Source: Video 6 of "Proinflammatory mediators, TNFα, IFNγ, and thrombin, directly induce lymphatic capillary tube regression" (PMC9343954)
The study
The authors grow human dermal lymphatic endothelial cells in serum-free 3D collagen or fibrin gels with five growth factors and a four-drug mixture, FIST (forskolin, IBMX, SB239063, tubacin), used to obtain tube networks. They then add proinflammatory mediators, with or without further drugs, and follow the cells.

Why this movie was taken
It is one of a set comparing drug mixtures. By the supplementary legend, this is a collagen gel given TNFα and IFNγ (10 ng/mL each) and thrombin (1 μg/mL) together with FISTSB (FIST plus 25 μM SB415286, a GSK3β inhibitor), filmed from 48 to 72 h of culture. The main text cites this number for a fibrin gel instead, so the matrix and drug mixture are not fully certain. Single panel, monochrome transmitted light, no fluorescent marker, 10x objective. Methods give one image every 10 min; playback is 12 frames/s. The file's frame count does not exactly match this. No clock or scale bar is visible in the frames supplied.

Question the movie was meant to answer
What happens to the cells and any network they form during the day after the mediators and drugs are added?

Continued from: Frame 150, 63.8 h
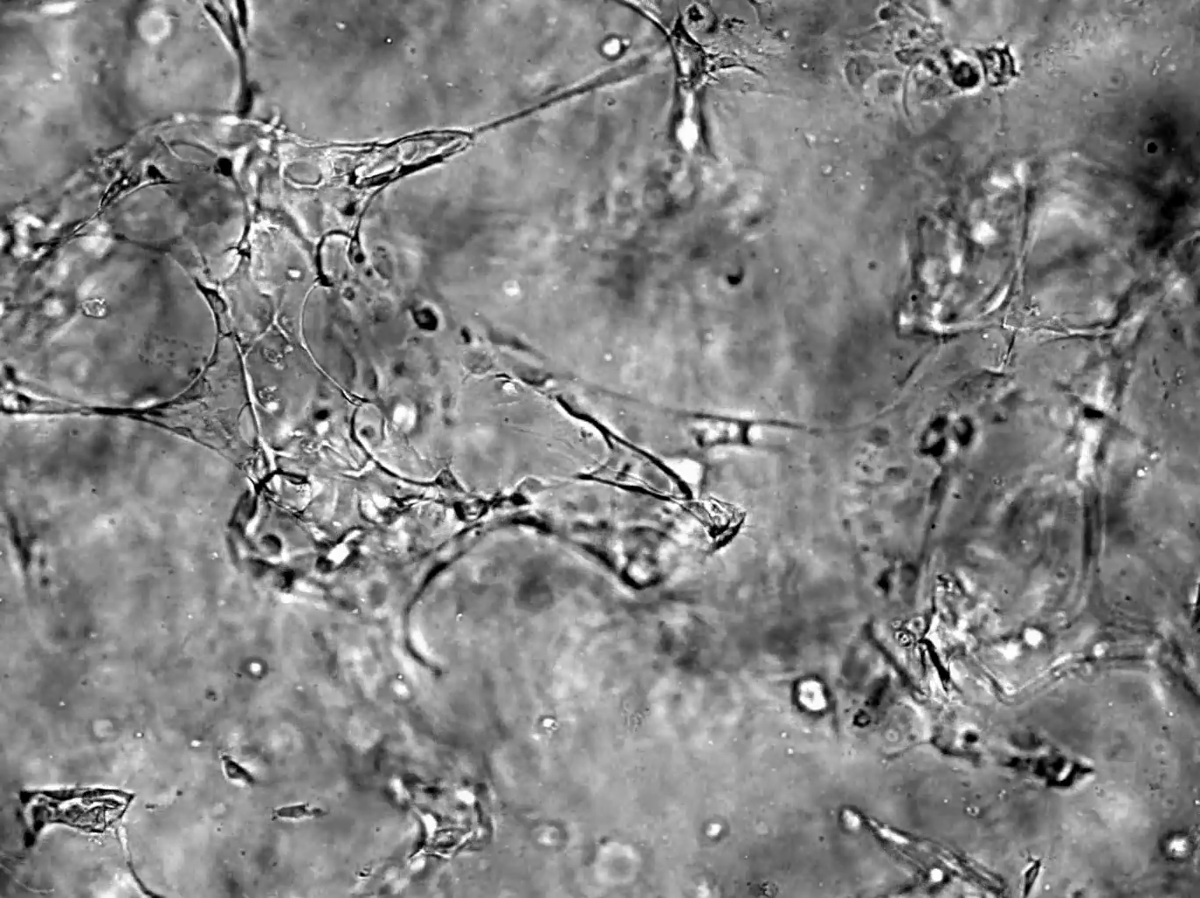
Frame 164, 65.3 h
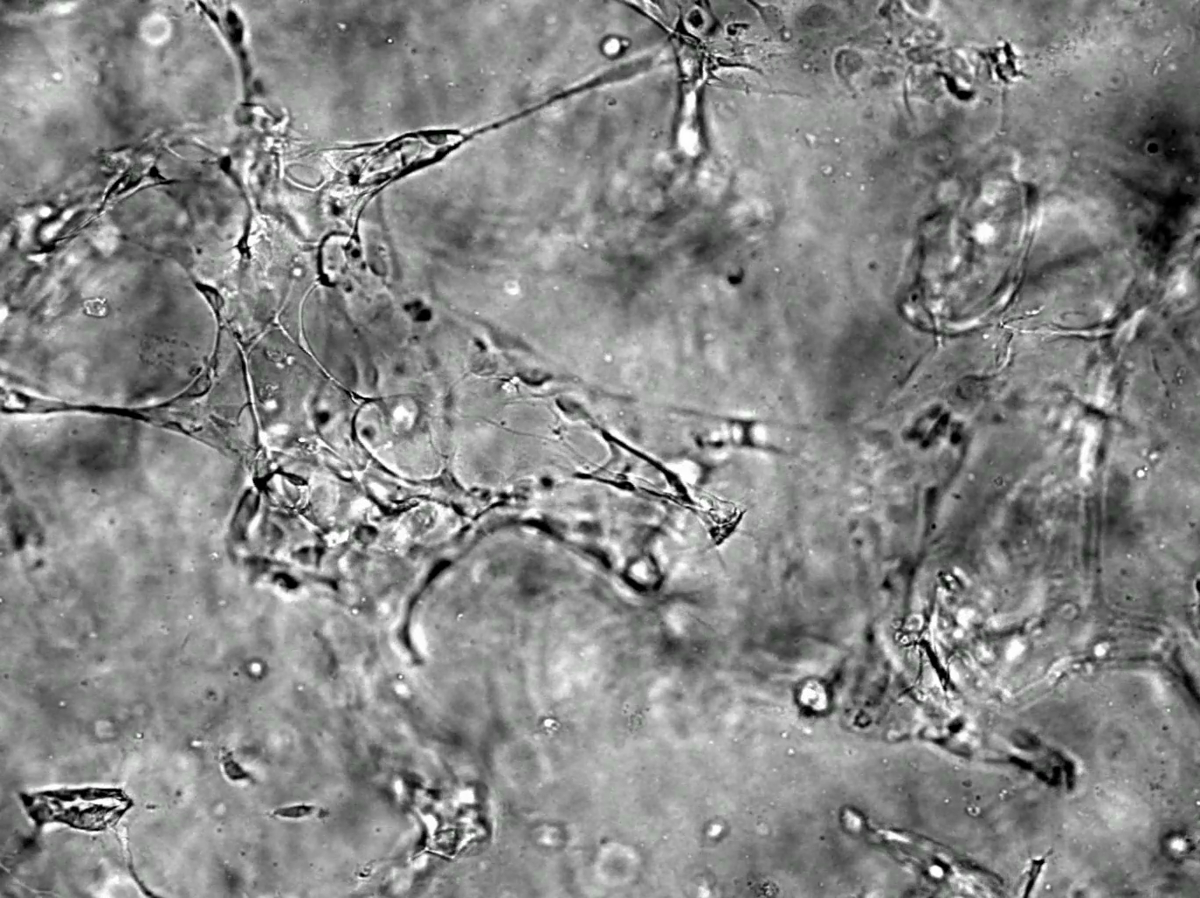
Cells are drawing the network into compact, curved units while its densest junctions hold. In the right-hand cord, the beaded group changes gradually from an angular outline to a smooth oval loop, supporting the earlier idea that its cells are rejoining. A closed rim sharing actomyosin tension would round up this way, but transmitted light cannot show whether it encloses a lumen.

At the diagonal cord, the arc's fine, curved border around its gel space becomes clearer by 65.3 h, and the straight path beside it is now thick and dark. Two links therefore coexist here, the straight one probably bearing most of the load.

Below the central cord, the arch's pointed tail shortens into a thick, blunt foot, consistent with retraction toward a remaining matrix adhesion. The upper segment draws its end in a little further, though its thread holds. In the left plexus, the fine branched links and cell sheet remain, again consistent with shared load.

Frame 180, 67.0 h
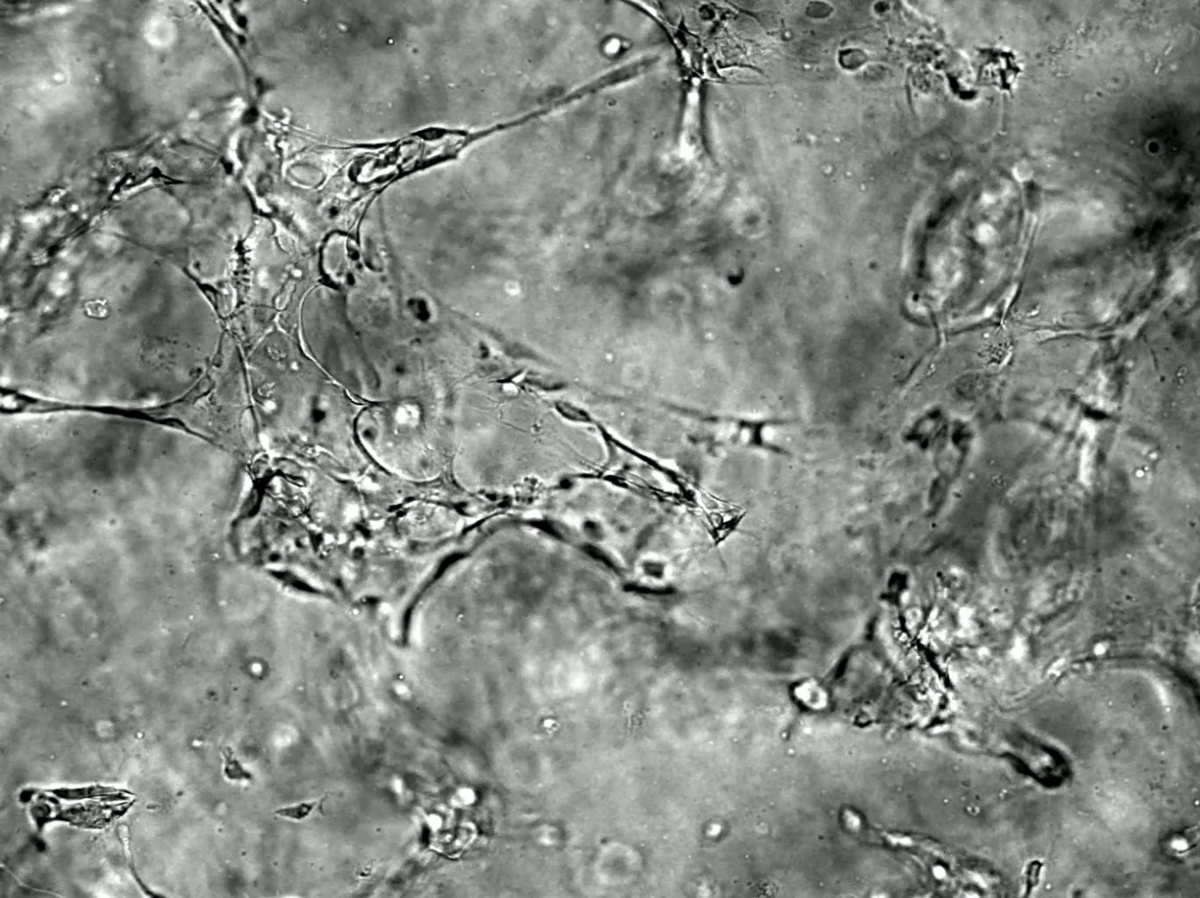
Cells in the left plexus, until now the steadiest part of the network, are giving way locally. At its upper node, a cell's surface turns granular at about 66.3 h, looks smoother again by 66.5 h and becomes a beaded, spiky column by 66.9–67.0 h. Retraction along a strand that is still attached could produce this, as could blebbing in an early dying cell; the images so far cannot decide. The thick cell border beside the left gel space also thins and turns more angular, so shared load only delays remodelling here.

At lower right, the strand from the right-hand cord withdraws after about 66.2 h, and its former target gathers into a triangular cluster, consistent with actomyosin shortening after a weak link failed.

Between the sac and the arch's foot, cells instead line up across most of the gap by 67.0 h, probably forming new contacts. The right-hand oval loses its even lower rim, weakening my reading of a closed loop under shared tension, though focus may contribute.

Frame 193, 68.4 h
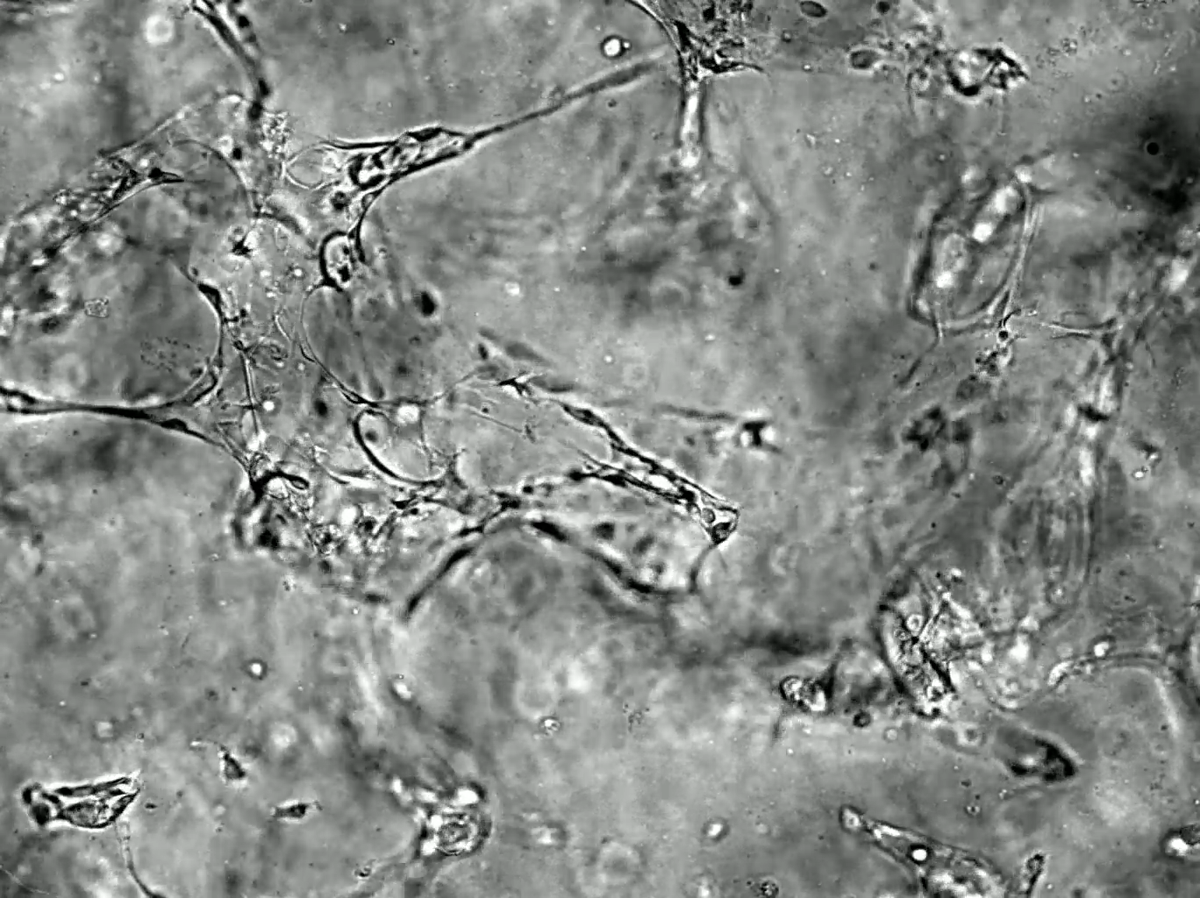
Cells at the freed end of the central cord are closing a gap even as a newer bridge below the cord weakens. From about 67.8 h, a thin curved process joins the right end of the arch to the cord's terminal cap, and by 68.4 h it completes a border around a pocket. Rac-driven protrusion followed by cell–cell adhesion could do this, but a sealed lumen is not shown. At the arch's other end, the line of cells from the sac meets the foot by about 67.4 h, then thins to a faint strand as the foot slims, though focus may add to its fading.

In the left plexus, the beaded column gathers into a compact body by 67.2 h and is a small, star-shaped remnant by 68.4 h. This favours retraction, although it does not exclude death. The strand beside it thins, while the left gel space regains a smooth, thick border, so the angular thinning I described there was reversible.

At lower right, the isolated compact cell, until now one bright body, becomes two that stay distinct from about 67.2 h and draw apart. Division or fragmentation could produce this; unlabelled nuclei cannot decide. The spindle cell beyond the arc draws in its fine processes, consistent with continued contraction.

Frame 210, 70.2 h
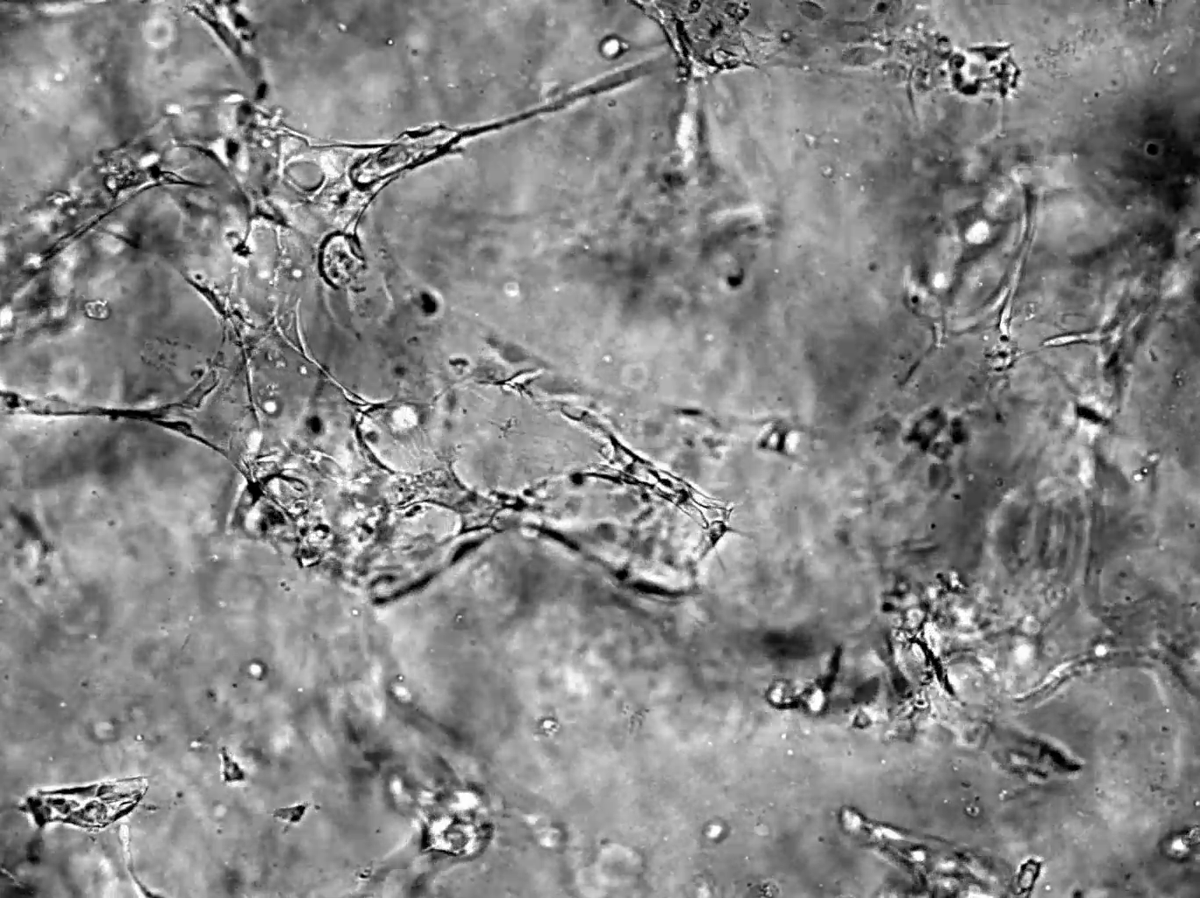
Cells around the closed pocket are now pulling its border taut, while other cell-lined spaces lose their walls. The process joining the arch to the terminal cap straightens between about 68.7 and 69.2 h, and the pocket stays angular, as expected when new junctions carry actomyosin tension. At the arch's other end, the foot swings and extends toward the sac, thickening until it meets the cells at its base by 70.2 h, so the faded bridge there is renewed.

In the left plexus, the thick border beside the left gel space thins through 69.6 h and is largely gone by 70.2 h, so its recovery did not last. The right-hand oval similarly keeps its right wall while its left wall fades, although focus may contribute.

The lower-right cluster loses its firm outline and breaks into beads and short bars; retraction or apoptotic blebbing could explain this. Beside it, the two bodies that came from the isolated compact cell move further apart and round up. A dark upright process standing next to them probably belongs to the shrinking cluster, whose near side has drawn in.

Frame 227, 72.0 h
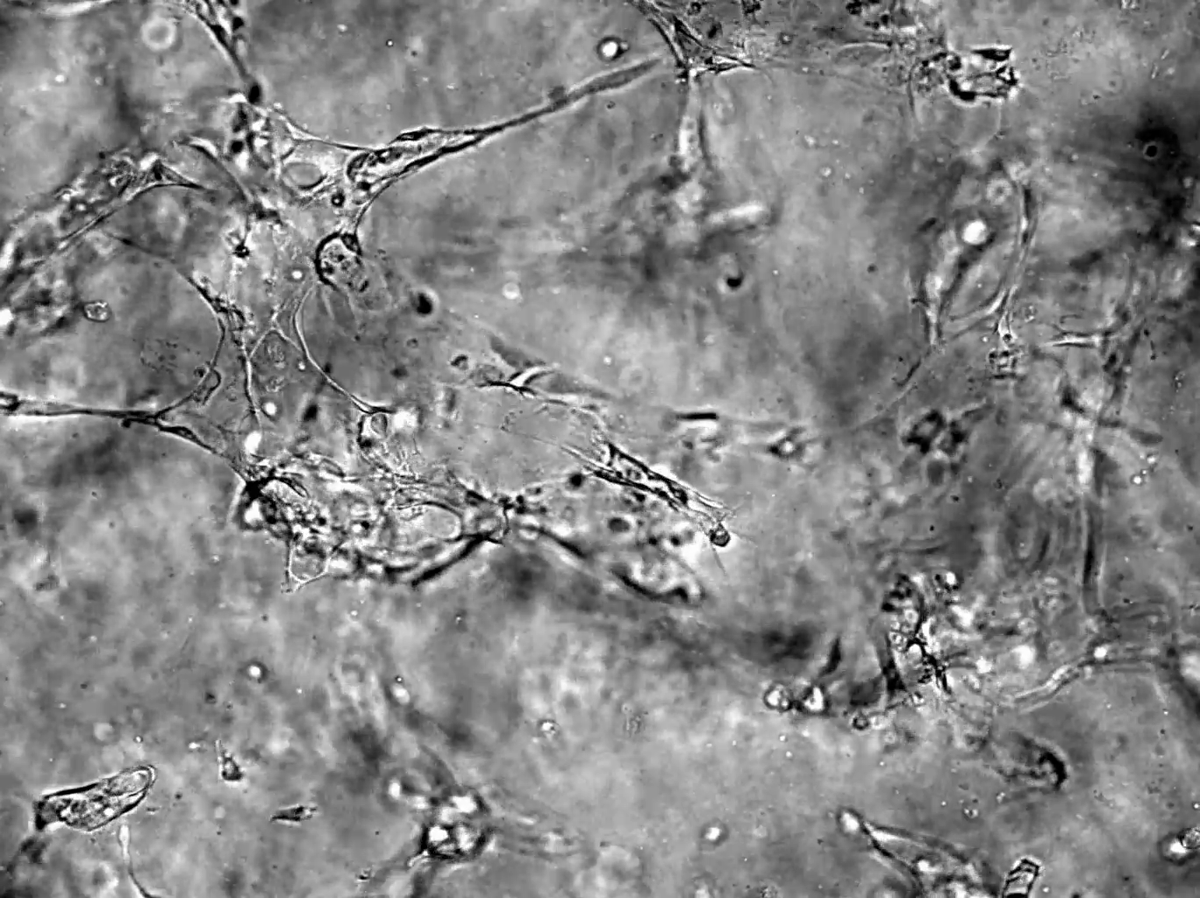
Cells around the angular pocket have lost the junction that closed it, so this repair failed under the tension it carried. The process joining the arch to the terminal cap parts by about 70.5 h, and the arch's freed end curls back. By 71.2 h the cells of the cord above have also drawn away from their links to the node and upper strand, forming a straighter, compact bar with fine threads trailing into the gel, probably retraction fibres left as adhesions release. This again fits actomyosin pull exceeding adhesion.

The arch's other end keeps its contact: its protruding foot is absorbed into a more continuous border at the sac's base, where a small pointed cell edge spreads from about 70.5 h. Left-plexus cells regain a thin, curved border. In the right-hand oval, the outer left wall stays faint, while a dark inner border remains beside the bright bodies, so its cells are probably closing up toward the right wall.

At 72 h the network is partly fragmented but still adhesive and motile. Without a comparison condition, this movie cannot assign the damage to the mediators or the survival to the drugs.

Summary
Lymphatic endothelial cells hold a network together when cell–cell junctions and matrix anchorage withstand actomyosin tension. Here that balance shifted toward retraction, with local repair throughout. At 48.0 h, branching cords joined most cells. Isolated cells and thin processes shortened within the first hour, and a multicellular strand parted by 49.1 h. Main cords followed: the central cord pulled free of the right-hand cord near 54.6 h, then kept shortening, and the upper cord thinned to a thread between about 55.3 and 56.2 h without parting. The sac below the left plexus contracted into a compact cluster.

Cells also spread, repolarised and rejoined. The isolated piece of the parted strand moved back to its node and merged with it by about 54.1 h. The upper thread thickened from about 60 h and was a substantial cord at 72.0 h. Cells below the central cord closed a pocket at 68.4 h but lost it by about 70.5 h. The left plexus lost some fine threads early but resisted longest, with clear local losses from about 66.9 h. At 72.0 h the network was fragmented in places, though still adhesive and motile. Junctions, integrins and RhoA or Rac activity are inferred, not imaged.

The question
Over the day after treatment, cells retract and the network partly breaks into compact groups, but it does not collapse completely. Comparing 48.0 with 57.6 h shows the central cord's lost connection; 63.8 and 72.0 h show its further shortening, the rebuilt upper cord and the surviving left plexus. The movie therefore answers what happens here partly. Focus hides some links, transmitted light cannot prove lumens or junctions, and death cannot be separated reliably from contraction. Alone, it cannot tell whether the mediators caused the damage or the drugs limited it. Two companion films, labelled as collagen with FIST alone and with FIST plus mediators, give a coarse comparison: the area of sharp cell structure fell by roughly 8–24% here, 30–46% with FIST plus mediators and 0–9% with FIST alone. That fits partial protection by the added GSK3β inhibitor, but each film is one field, blur affects the measure, and the matrix and drug mixture are uncertain.

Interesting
1. The upper cord regrew along a surviving thread (57.6, 63.8, 72.0 h), and a detached strand piece returned to its own node. A residual process or aligned matrix may guide repair. I am fairly confident of both events, less of the mechanism, since focus contributes to the thickening. Test by cutting the thread with a laser while imaging labelled matrix, F-actin and VE-cadherin.

2. The looped left plexus outlasted the free-ended central cord. Closed loops may share load across more junctions. Confidence is moderate to low: one field, and local density or depth could explain it. Test by severing matched links in both geometries, measuring gel strain, and inhibiting myosin or ROCK.

3. The isolated compact cell repeatedly rounded and re-extended, so shape alone is a poor sign of death. From about 67.2 h it became two bright bodies that moved apart and were still separate at 72.0 h: division or fragmentation is possible, and a neighbour's arrival is unlikely. Reversibility and the split are fairly secure; its meaning is not. Test with nuclear, caspase and membrane-integrity reporters.

